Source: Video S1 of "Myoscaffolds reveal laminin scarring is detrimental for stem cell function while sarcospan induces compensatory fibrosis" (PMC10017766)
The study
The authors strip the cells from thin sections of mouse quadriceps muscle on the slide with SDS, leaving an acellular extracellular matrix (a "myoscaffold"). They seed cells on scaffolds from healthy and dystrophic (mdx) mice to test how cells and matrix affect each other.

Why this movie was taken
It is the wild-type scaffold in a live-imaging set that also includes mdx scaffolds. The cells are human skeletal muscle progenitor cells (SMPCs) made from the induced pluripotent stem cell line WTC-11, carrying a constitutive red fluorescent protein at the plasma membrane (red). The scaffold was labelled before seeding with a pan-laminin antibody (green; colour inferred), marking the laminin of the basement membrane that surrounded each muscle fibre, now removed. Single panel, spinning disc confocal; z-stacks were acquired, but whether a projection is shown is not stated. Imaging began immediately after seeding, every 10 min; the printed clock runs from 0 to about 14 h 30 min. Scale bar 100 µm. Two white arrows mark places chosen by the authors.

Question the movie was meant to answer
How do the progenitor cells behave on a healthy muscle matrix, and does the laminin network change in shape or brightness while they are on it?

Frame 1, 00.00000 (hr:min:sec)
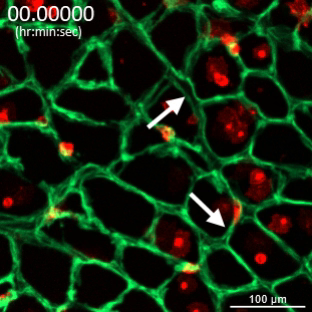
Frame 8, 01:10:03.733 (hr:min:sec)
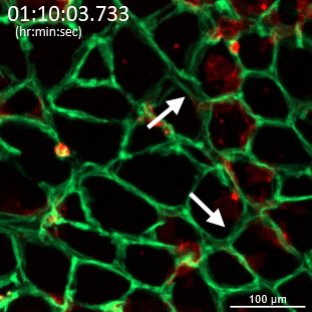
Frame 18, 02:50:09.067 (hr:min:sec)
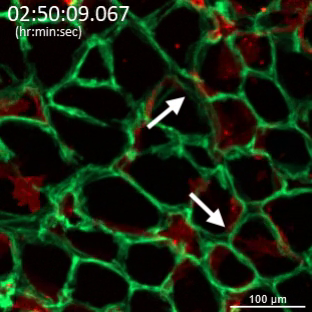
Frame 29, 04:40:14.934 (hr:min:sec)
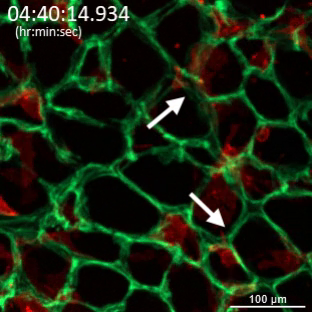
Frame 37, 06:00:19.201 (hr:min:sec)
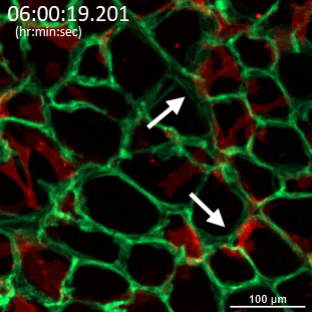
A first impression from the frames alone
Laminin walls at both arrows are remodelled within the first 1-2 h and never return. The notes record both walls shifting about 10 µm or more by 01:10-02:00 and turning from crisp lines into broad, dim bands that persist to 14:30. Below the upper arrow, peak laminin fell by about a third while the sum across the wall fell only about a tenth, which fits splaying or tilting of a sheet better than removal. At the lower arrow the wall moved outward, away from the cell inside it, so a simple inward pull by that cell does not explain it. The change begins while cells are still spreading, so a one-off release of stored tension or separation of the paired basement membranes of neighbouring fibres is plausible (inference). This contrasts with later deformations that recover in 1-2 h and suggests both an elastic and a plastic regime in healthy matrix.

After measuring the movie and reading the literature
Muscle matrix walls shift as cells first attach
In one film of a healthy, cell-stripped muscle section, 31 of 64 laminin wall segments shifted by more than 3 µm in the first two hours after progenitor cells were added, mostly toward the side with more cells, and 21 of those 31 kept at least half of the shift.

What cannot be settled comes first. No cell-free, myosin-inhibited or cell-removed scaffold was filmed, and there are no z-stacks, so cause, plasticity, sheet parting and tilt are untested. One test went against the traction reading: in non-scarred mdx, shifted wall segments point to the cell side no more than chance (15 of 29).

What is seen is this. The wall below the upper arrow's tip moves 15 µm by 2 h and remains 11 µm from its start at 14.5 h, far beyond stage drift. It dims, but it does not stay broader, and laminin sums depend on the box. The lower wall moves out 8 µm by frame 11, returns to 2-3 µm by frames 16-20, and then wanders around 5 µm. So only one of the two arrow walls shows a shift that does not return.

The arrows are not special. In the wild-type field 31 of 64 segments shift by more than 3 µm within 2 h, and 21 of those 31 keep at least half. In non-scarred mdx 29 of 91 shift and 19 of 29 keep half; in scarred mdx only 4 of 55 shift and none keeps half. A movie that starts with spread cells has no early excess. A synthetic warp shows the tracker follows such motion, with about a tenth lost in the mdx fields.

Traction on first contact is the leading explanation for wild type: 25 of 31 shifted segments move toward the side with more cells (6 of 8 among the largest), and displacement falls with distance, though not monotonically. At both arrows, cells occupy the lumen toward which the wall moves, so the reader's case against a cell's pull does not hold. Settling of the section remains a serious rival: walls far from cells still move about 1.8-1.9 µm, and a nearly cell-free area of scarred mdx moves early too.

Separate elastic and plastic regimes are not supported, because later shifts are also retained at 0.5-0.9.

The paper says its arrows mark stretching and deformation of the basement membrane before laminin remodelling. Its supplement starts laminin plots at 3 h, when the image had stabilised. Figures 1-3 do not plot wall shifts. Fast, plateauing, partly non-recoverable deformation after seeding is known in collagen and fibrin gels (PMC6472805). What is left is a modest measured case in native muscle matrix, from one field per condition.

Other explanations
(a) Cell-independent settling, swelling or thermal relaxation after medium exchange: about 30% as main cause. For: early and network-wide; present in nearly cell-free right part of mdx-S (red <0.3% in the first 2 h; displacement 1.6 µm against 0.5-0.8 after 6 h); no cell-side bias of segments in mdx-NS. Against: WT cell-side bias 25 of 31 and decay with distance. The mdx-S correlation there is not drift-corrected (drift about 2.5-3 µm). Both (a) and traction may act together.
(b) Release of stored tension or parting of paired basement membranes: about 5%, untested. Two lines are already visible at the upper wall at frame 1.
(c) Focus or z change: about 5%. Fade is smooth; a focus step would not move a wall 15 µm sideways, but tilt versus splay cannot be told apart.
(d) Laminin removal at the arrows: not shown; sums are box-dependent.
(e) Separate elastic and plastic regimes: not supported. Later 2 h windows also retain 0.5-0.9 (0.5 expected for stationary jitter). The first window is highest in WT (0.9) but not in mdx-NS (0.72-0.83 against 0.82-0.93 for the window from frame 19).

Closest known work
Nearest outside paper: PMC6472805 (opened): cells deform collagen and fibrin gels within minutes of seeding, displacement plateaus within hours and is substantially non-recoverable, tested by lysing cells. Same kind and similar kinetics; differs in reconstituted gels, other cells and a true unloading test, absent here. Source PMC10017766 (opened): same movie and arrows, deformation stated, early instability acknowledged, no measurement. PMC5640679 (opened): fibroblasts pull and stretch decellularised mesentery basement membrane over days; myosin II needed for hole widening. PMC5635002 (abstract only): collagen gels irreversibly remodelled by traction. PMC9311603 (opened, passages): myoblasts on decellularised muscle sheets; no wall deformation in the passages read. What is left as new: size, timing and partial persistence of wall shifts in native muscle matrix, in one WT and one mdx-NS field.

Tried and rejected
Rigid drift: rejected. Arrow sites as unique: rejected, 31 of 64 segments shift. Permanent change at the lower wall: rejected in strength. Lasting broadening at the upper wall: not found. Laminin loss at upper site: box-dependent. Two mechanical regimes: rejected. Cell-side bias as a general rule: failed at segment level in mdx-NS, 15 of 29. Pixel-level bias in later windows: 1 of 2 WT windows positive (frames 61-73), 0 of 4 in the two other early-start mdx movies. Equal strength in mdx-S: rejected, 4 of 55 segments. Tracker failure as the source: rejected by a synthetic warp, though it recovered only 88-89% in the mdx fields. Cell-free, inhibitor, unloading and z-reslice tests: cannot be run.

